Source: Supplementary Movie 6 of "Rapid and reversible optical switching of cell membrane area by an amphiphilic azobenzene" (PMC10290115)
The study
The authors made a small amphiphilic azobenzene, Azo-SO3H, which UV light (about 365 nm) converts from its resting E-isomer to the Z-isomer and visible blue light (about 465-490 nm) converts back. They test how switching it affects the membranes of living cells, mainly human red blood cells, using free-floating cells and micropipette aspiration.

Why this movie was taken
It belongs to the part that goes beyond red blood cells to three adherent cell lines. This one shows AB1167 human myoblasts on a glass-bottom dish, filmed directly after Azo-SO3H was added (0.5 mM in these experiments) and illuminated with UV and visible light in turn. It is unlabelled brightfield, so grey levels are optical contrast, not a fluorescent reporter. Single panel. The first frame is labelled "initial"; a red arrow points to the upper cell edge, but its meaning is not explained in the text. Scale bar 10 µm. Frame interval, total duration and the number of light switches in the movie are not stated.

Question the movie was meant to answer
Does changing the illumination alter the shape or edge position of these cells, and if so where, how, and does it reverse?

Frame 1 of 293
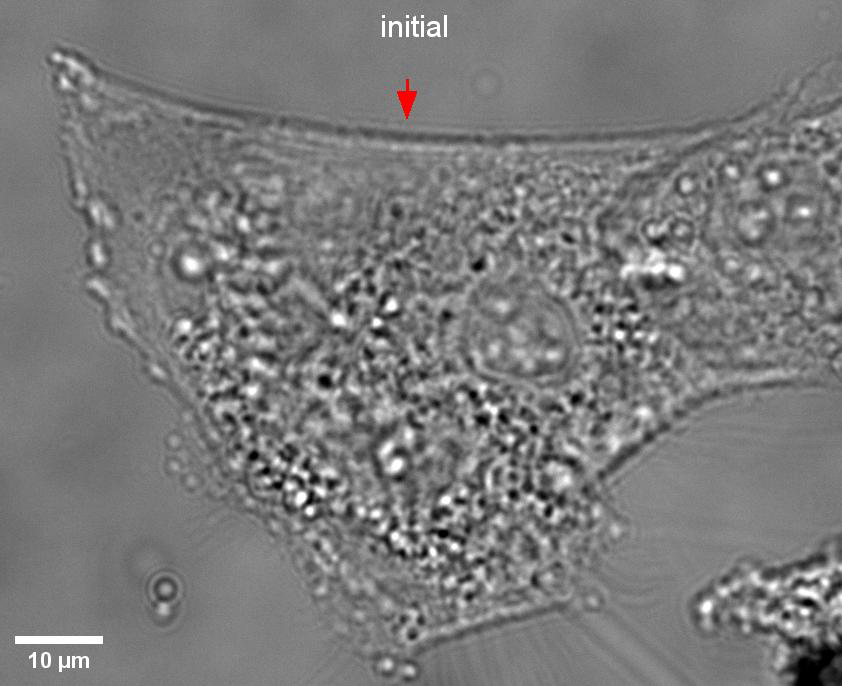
A spread myoblast is held in tension between its adhesions, and its free edge sits where the inward pull of actomyosin and membrane tension is balanced by anchorage to the glass. The arrowed edge shows this balance: it bows smoothly inward between a pointed, beaded corner and the neighbouring cell, with faint parallel lines just inside that are probably actin bundles. Along the lower margins, thin straight fibres extend onto the glass, probably retraction fibres left where the edge has withdrawn. An oval nucleus with several nucleoli lies amid dense granules, likely mitochondria, lysosomes and lipid droplets, while the cytoplasm under the arrowed edge is thinner and clearer. A second nucleus lies in the adjoining cell or cell region; no clear boundary separates the two.

Azo-SO3H, an amphiphile, should insert into the plasma membrane, probably mainly its outer leaflet. Switching between E and Z would change the area each molecule occupies or how strongly it partitions into the membrane, altering membrane area and tension. Unlike a red blood cell, this cell has adhesions and a contractile cortex that could restrain the response, so a long unsupported edge is a sensible place to look.

For now the cell looks intact and well spread, without obvious large blebs or rounding. One frame cannot show whether the edge is already moving or whether the compound has had an effect.

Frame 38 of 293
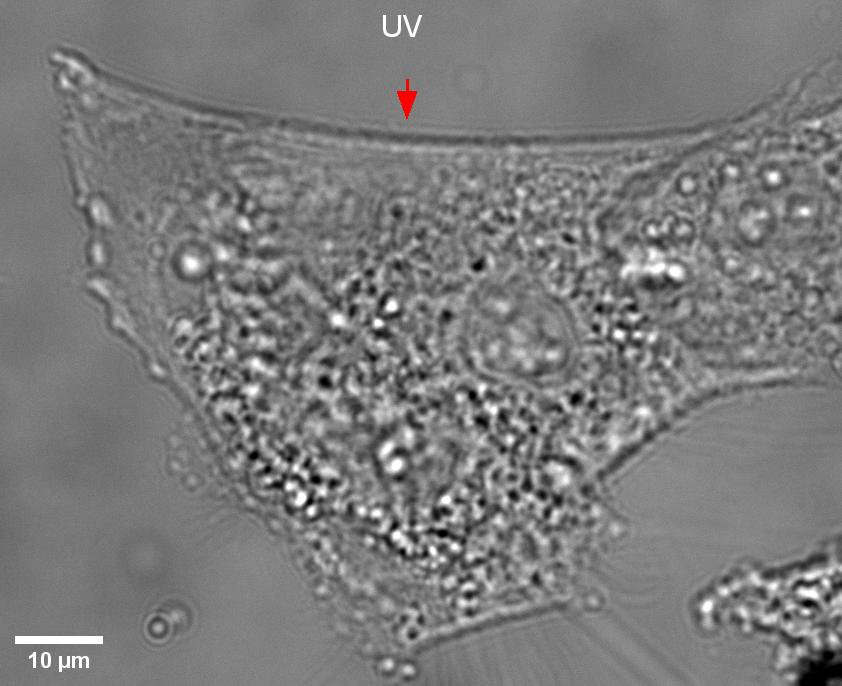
The myoblast draws its free edges inward in the first UV period, most of all at mid-span of the arrowed edge. That edge stays still until frame 27, although the UV label appears at frame 15, then moves about 0.24 µm into the cell by frame 30, deepening its bow. It slips back to about 0.17 µm by frame 38. The beaded corner, lower margin and opposite concave margin move inward less, by roughly 0.05 to 0.1 µm, and the cytoplasm under the arrowed edge moves with it. This is a small tightening of the whole outline; no fibres let go and no blebs appear.

A very faint rise in picture brightness also starts at frame 28, so the UV probably reached the cell after its label. The jump within two or three frames fits E-to-Z switching in a membrane that already holds Azo-SO3H. A concave edge should bow inward if membrane or cortical tension rises, so the switch probably reduces membrane area or raises tension; a direct effect of UV on actomyosin could do the same. The partial relaxation suggests that membrane folds, caveolae or the cortex take up some of the load.

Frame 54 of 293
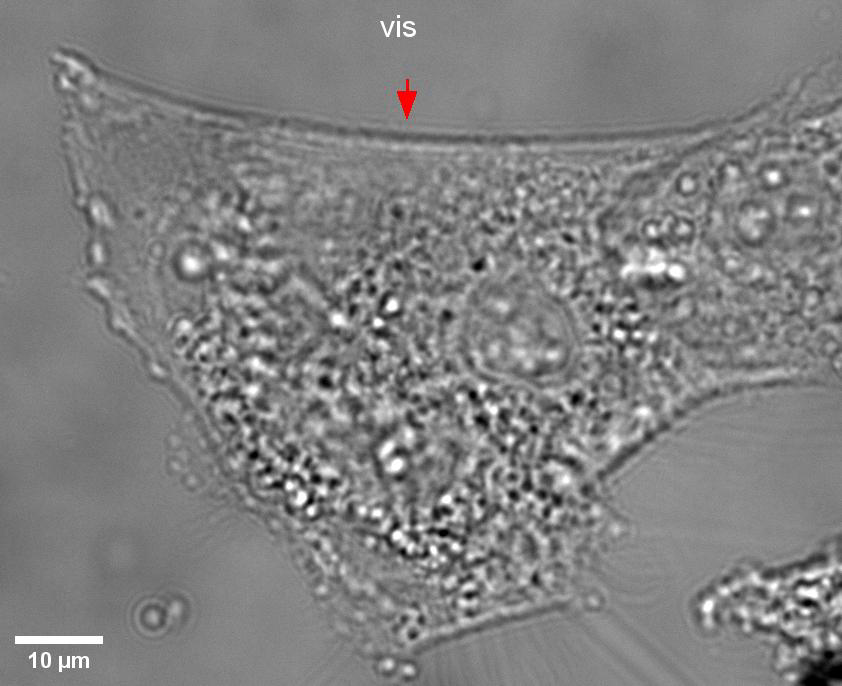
The myoblast begins letting its arrowed edge back out, reversing the inward pull of the first UV period. The label changes to visible at frame 42; the edge slips outward slightly there, then waits about 0.12 µm inside its starting line until frame 50. From frame 51 it moves outward, fastest between frames 53 and 55, and by frame 54 it has regained most of the lost distance, with about 0.03 µm left.

The outward movement coincides with a clear rise in picture brightness from frame 50, probably blue light leaking into the image, so blue light seems to arrive some frames after its label. Blue light should return Z-Azo-SO3H to E, and the edge's recovery fits that: tension falls and the bow shallows. The pause before the brightening argues against a simple recovery from UV and suggests the Z form holds the cell in its tightened state until blue light erases it. Fibres stay attached throughout, so this looks like an elastic give rather than retraction and respreading.

Granules around the nucleus move only by the small amounts the rest of the cell does, so the interval is probably short compared with actin remodelling.

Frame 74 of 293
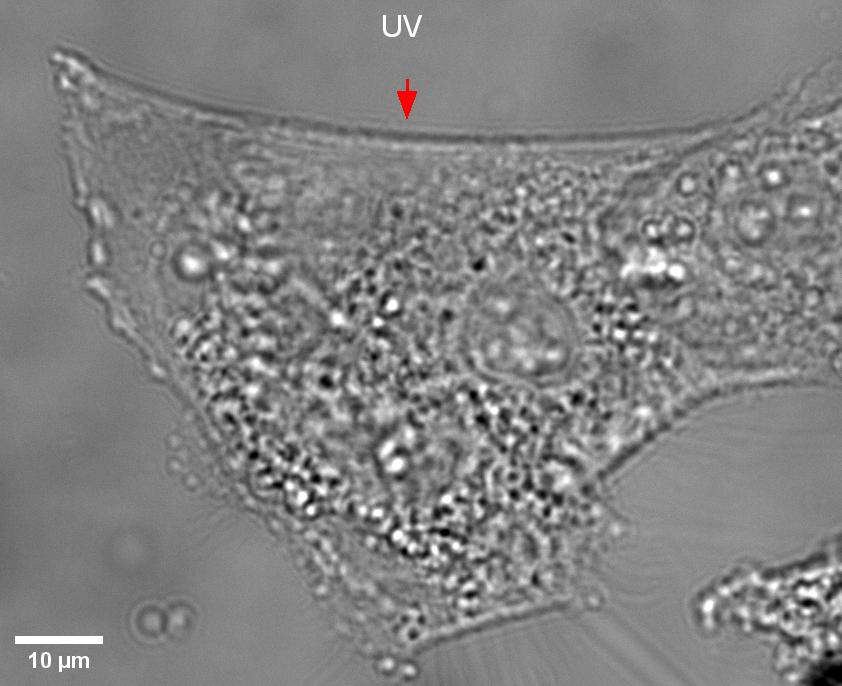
The myoblast completes its recovery in the first frames here and then rests. The arrowed edge moves outward a last few hundredths of a micrometre, by frame 57 lies on its original line to within about 0.02 µm, and holds there to frame 74. One inward and outward cycle has therefore reversed almost completely, as expected if blue light has returned Azo-SO3H to E and the membrane, cortex and adhesions were only strained elastically.

The UV label returns at frame 69 without any edge movement, but the picture keeps its blue-lit brightness, so UV has probably not yet reached the cell and these frames do not test the second switch. Outside the cell, two free particles lying close together shift slightly, probably by Brownian motion, while the perinuclear granules barely move, as expected in crowded cytoplasm. The small round bodies beside the lower-left margin stay put, with no sign of shedding.

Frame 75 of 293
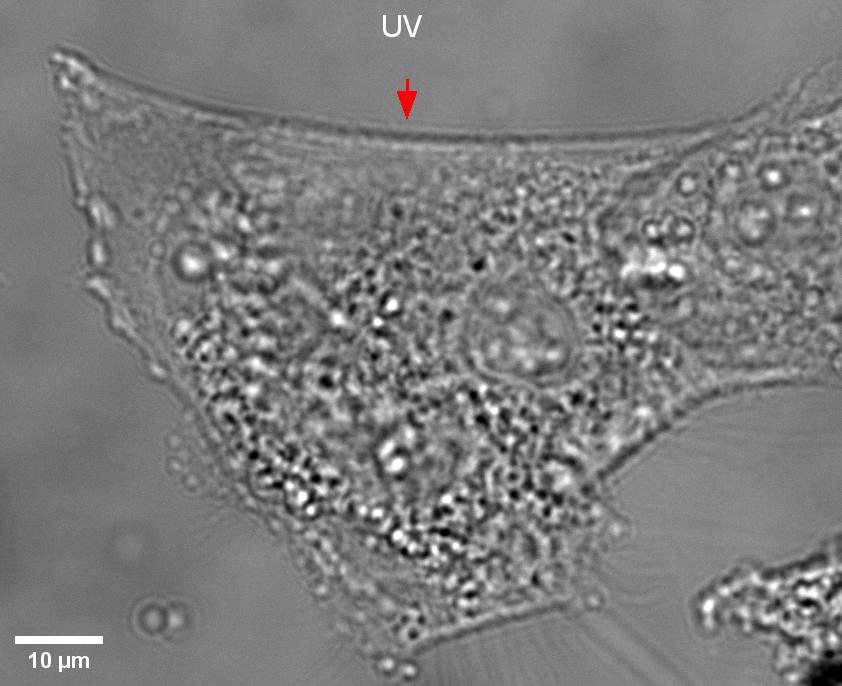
The myoblast does not move in this single frame, even though the illumination changes: picture brightness falls sharply, probably because the leaked blue light has just gone off. The arrowed edge stays on its recovered line to within 0.01 µm, and the nucleus, granules and vesicles keep their places. Azo-SO3H should remain in the E form once blue light ends, so a still edge is what the switch predicts.

This stillness is also useful as a check. A change in brightness alone does not shift the apparent edge, so the earlier inward and outward movements cannot be put down to the picture becoming darker or brighter. The label has read UV for several frames, but the cell has not yet responded, and UV light has probably not arrived.

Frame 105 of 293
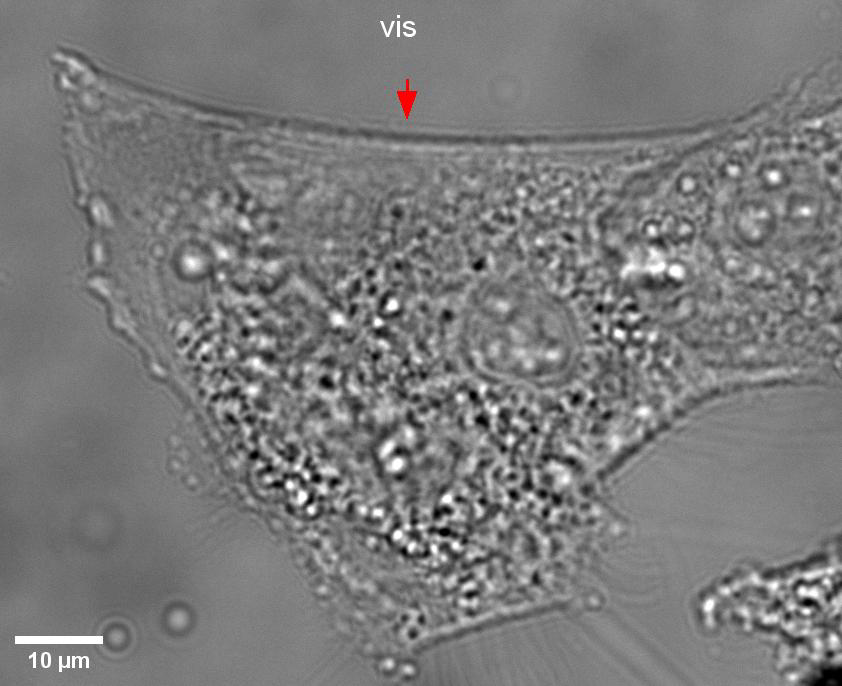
The myoblast pulls its arrowed edge inward again, about 0.16 µm between frames 81 and 85, then relaxes only partly, keeping roughly 0.11 µm of the displacement at frame 105. The lower margin moves inward by about 0.07 µm and the beaded corner by about 0.07 µm, so the outline tightens as before, but less than in the first cycle. The label changes to visible at frame 96, yet the edge does not return while the picture stays dark, so blue light has probably not reached the cell.

The repeat of a sharp inward step, again about 13 frames after the UV label, supports a light-triggered rise in tension. The smaller size could mean some Azo-SO3H has left the membrane, incomplete switching, or that the membrane and cortex have partly adapted. The adhesions hold, and no blebs or swelling appear. Two particles in the medium drift about 7 µm apart, so at least several seconds probably pass.

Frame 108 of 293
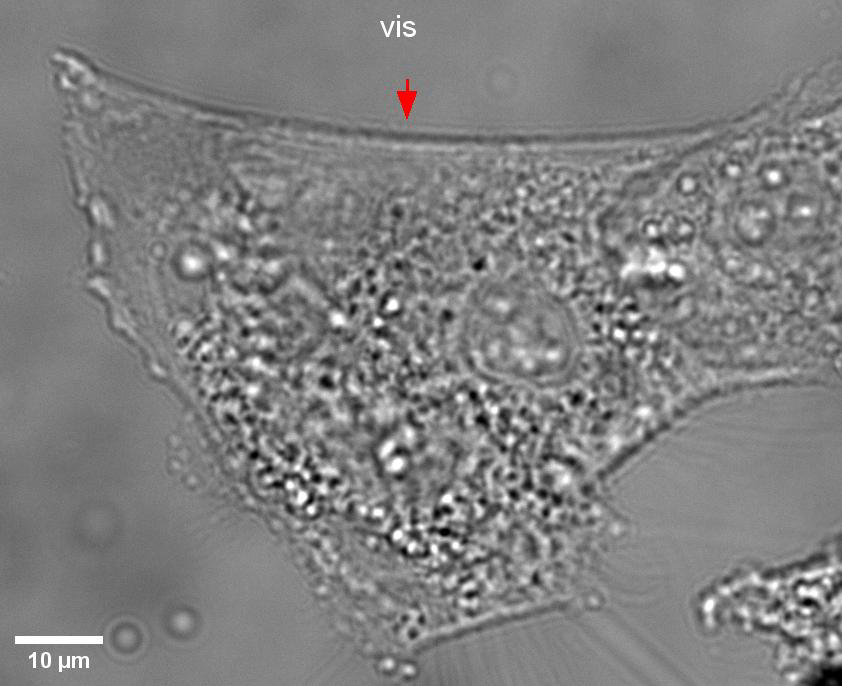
The myoblast releases its arrowed edge as blue light arrives. The picture brightens across these three frames, probably from leaked blue light, and the edge moves outward by about 0.07 µm, most of it in the last two frames. The cytoplasm just beneath the edge goes with it, while the nuclei and the vesicles between them move much less. The edge had stayed drawn in for many frames after the UV step and starts back only now, so blue light rather than time seems to release it. That fits conversion of Z-Azo-SO3H back to E and a fall in tension.

The recovery is not yet finished at frame 108. Its speed, a few frames, suits a passive adjustment of membrane and cortex better than new actin growth or turnover of adhesions.

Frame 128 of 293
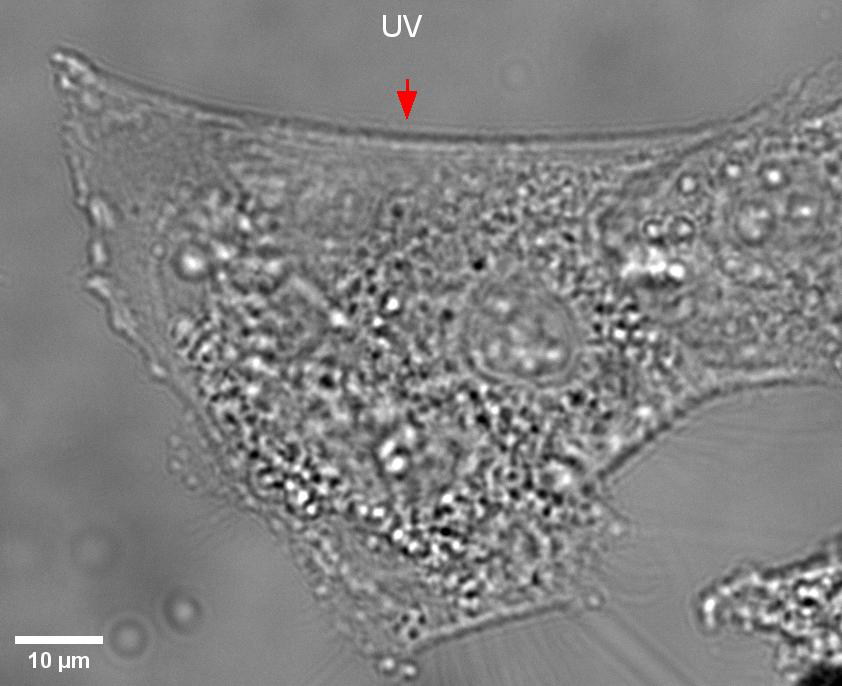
The myoblast finishes its second recovery and then rests. The arrowed edge moves outward by a further 0.04 to 0.05 µm by frame 112, back to its position before the second inward step, and holds there to frame 128 apart from a slow drift of the whole field. Two inward and outward cycles have now closed, so the response reverses and does not build up as permanent retraction.

The UV label appears at frame 123, but the picture stays bright and the edge does not move, so this UV exposure has probably not begun for the cell. The lower margins and fibres stay in place, and the small round bodies beside the lower-left margin neither multiply nor detach. Adhesions and cortex keep the movement small; the E form returned by blue light appears to be the relaxed state.

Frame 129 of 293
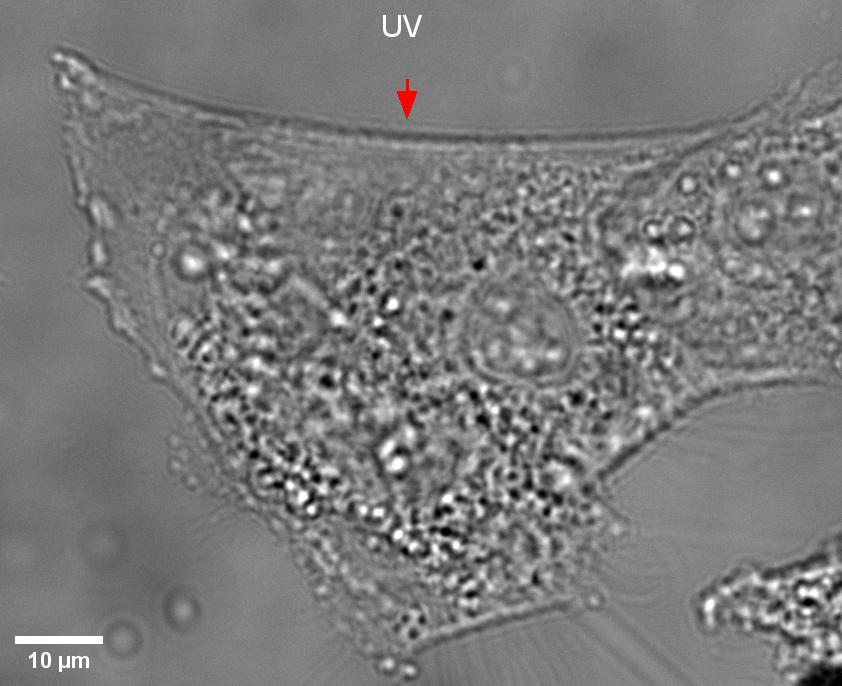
The myoblast keeps its relaxed outline as the blue light apparently goes off. Picture brightness falls sharply in this frame, but the arrowed edge stays in place to within 0.01 µm, and the beaded lower-left margin, its granules, fine fibres and attached bodies do not shift. Ending blue light should leave Azo-SO3H in the E form, so no change in membrane tension is expected until UV follows. The stillness again shows that the edge movements are not produced by brightness itself.

Outside the cell, one blurred particle moves by about 1 µm and another hardly at all, consistent with independent diffusion around a cell held by its adhesions.

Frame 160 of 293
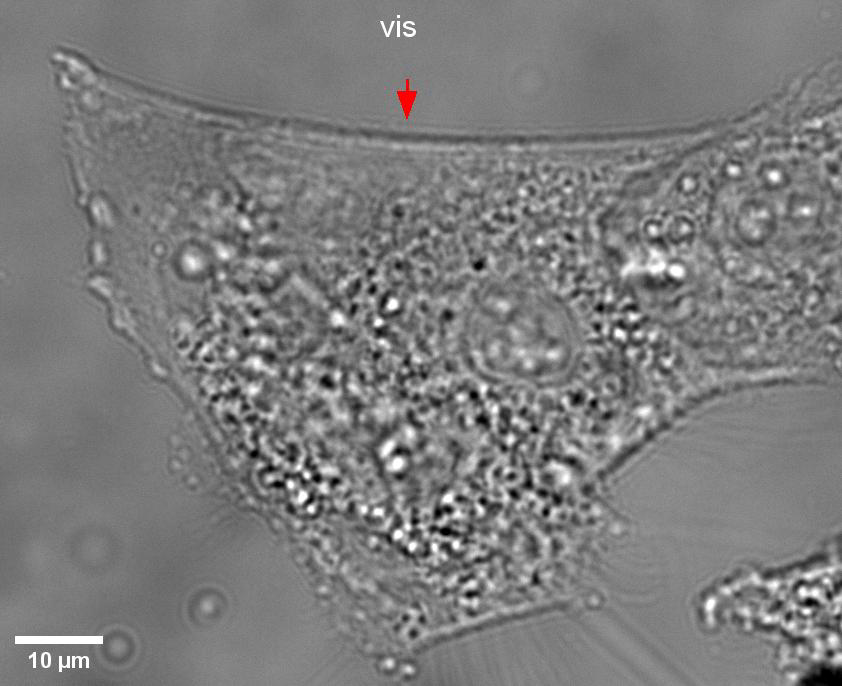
The myoblast draws its arrowed edge in for the third time. After holding still to frame 135, the edge moves inward by about 0.15 µm by frame 138, then slackens slowly, keeping about 0.1 µm at frame 159. The opposite concave and lower margins move inward by smaller amounts, and the nucleus shifts by about 0.04 µm, so part of the pull is passed through the cell. The label turns to visible at frame 150, but the edge does not start back until frame 160, as the picture begins to brighten.

The third inward step is almost as large as the second, so after the bigger first response the system is becoming reproducible. That favours a reversible mechanical response to Z-Azo-SO3H over progressive injury. Slow slackening within each UV period probably reflects membrane reserves and cortex adjusting to raised tension. There is still no blebbing, rounding or lost adhesion.

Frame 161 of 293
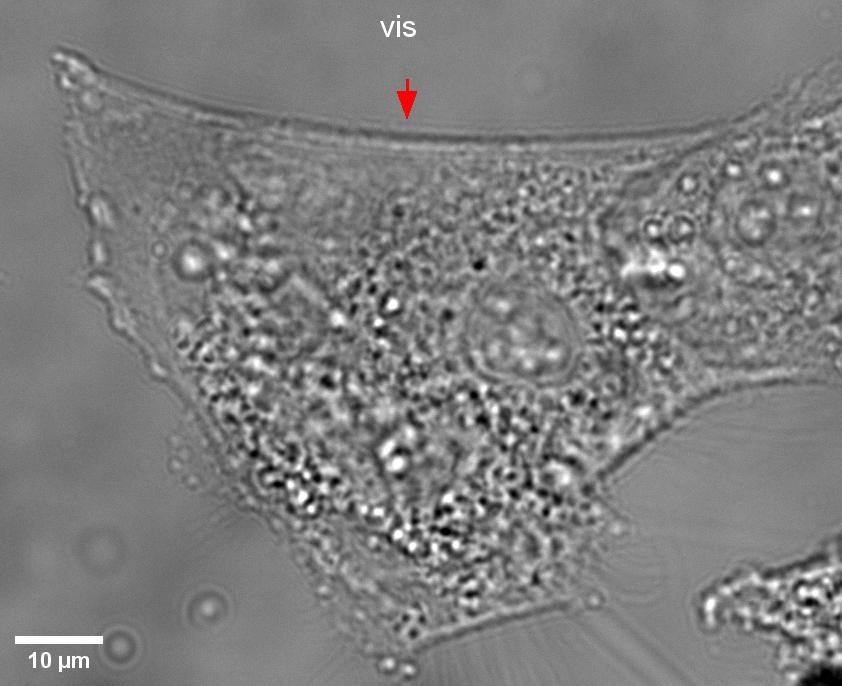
The myoblast is in the middle of releasing its arrowed edge, which moves outward by nearly 0.03 µm in this single frame as the picture brightens. Blue light has probably just reached the cell and is converting Z-Azo-SO3H back to E, so the tension holding the edge inward is falling. The step is several times the frame-to-frame variation of the edge when it is at rest.

The ring-like vesicles and the refractile cluster between the two nuclei keep their shapes and spacing, so the release is concentrated at the long free edge and shows no sign of swelling or rupture inside. The return is only beginning.

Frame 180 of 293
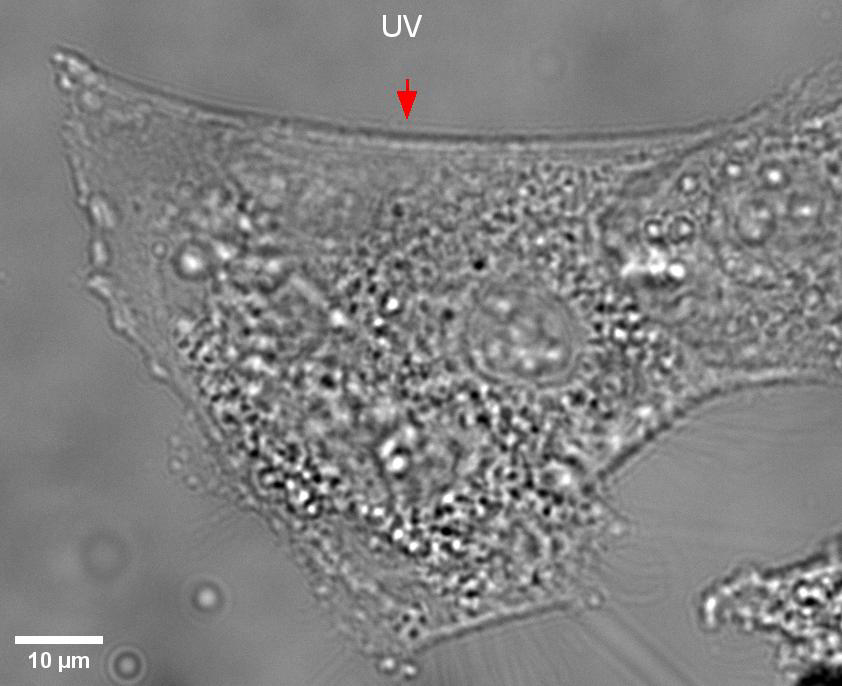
The myoblast completes its third recovery. The arrowed edge moves outward by about 0.08 µm by frame 166 and then holds its line to frame 180, apart from a slow drift of the field. The opposite concave margin, lower fibres and attached bodies also settle. Three cycles of inward pull and release have now closed without leaving the cell more retracted, as expected if blue light restores E-Azo-SO3H and the outline springs back elastically.

The UV label returns at frame 174, but the picture keeps its blue-lit brightness and the edge does not respond, so UV has probably not yet reached the cell. One particle in the medium gains a bright centre as it drifts about 1 µm while the cell keeps its sharpness, so the particle probably changed height and the recovery is not a focus change.

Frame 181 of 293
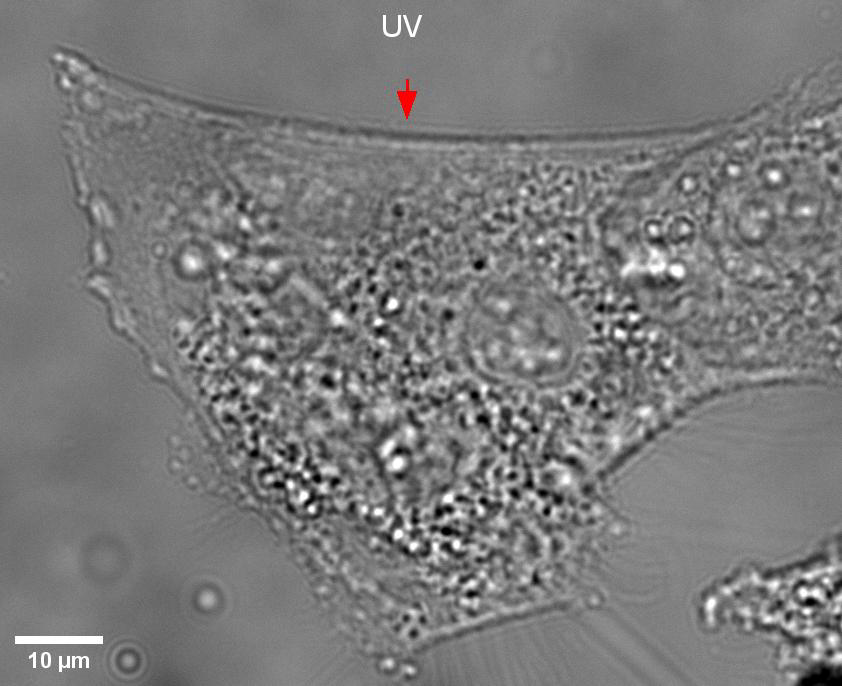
The myoblast stays in its relaxed state as the blue light apparently ends. Brightness falls sharply in this frame, yet the arrowed edge shifts by less than 0.01 µm and the vesicles, refractile cluster and granules between the two nuclei keep their spacing. With Azo-SO3H left in the E form, membrane tension has no reason to change, and the cell is ready for the next UV step rather than responding to one.

In the medium, one particle moves roughly half a micrometre and its centre sharpens, probably through a small change in height, while the cell's own focus holds.

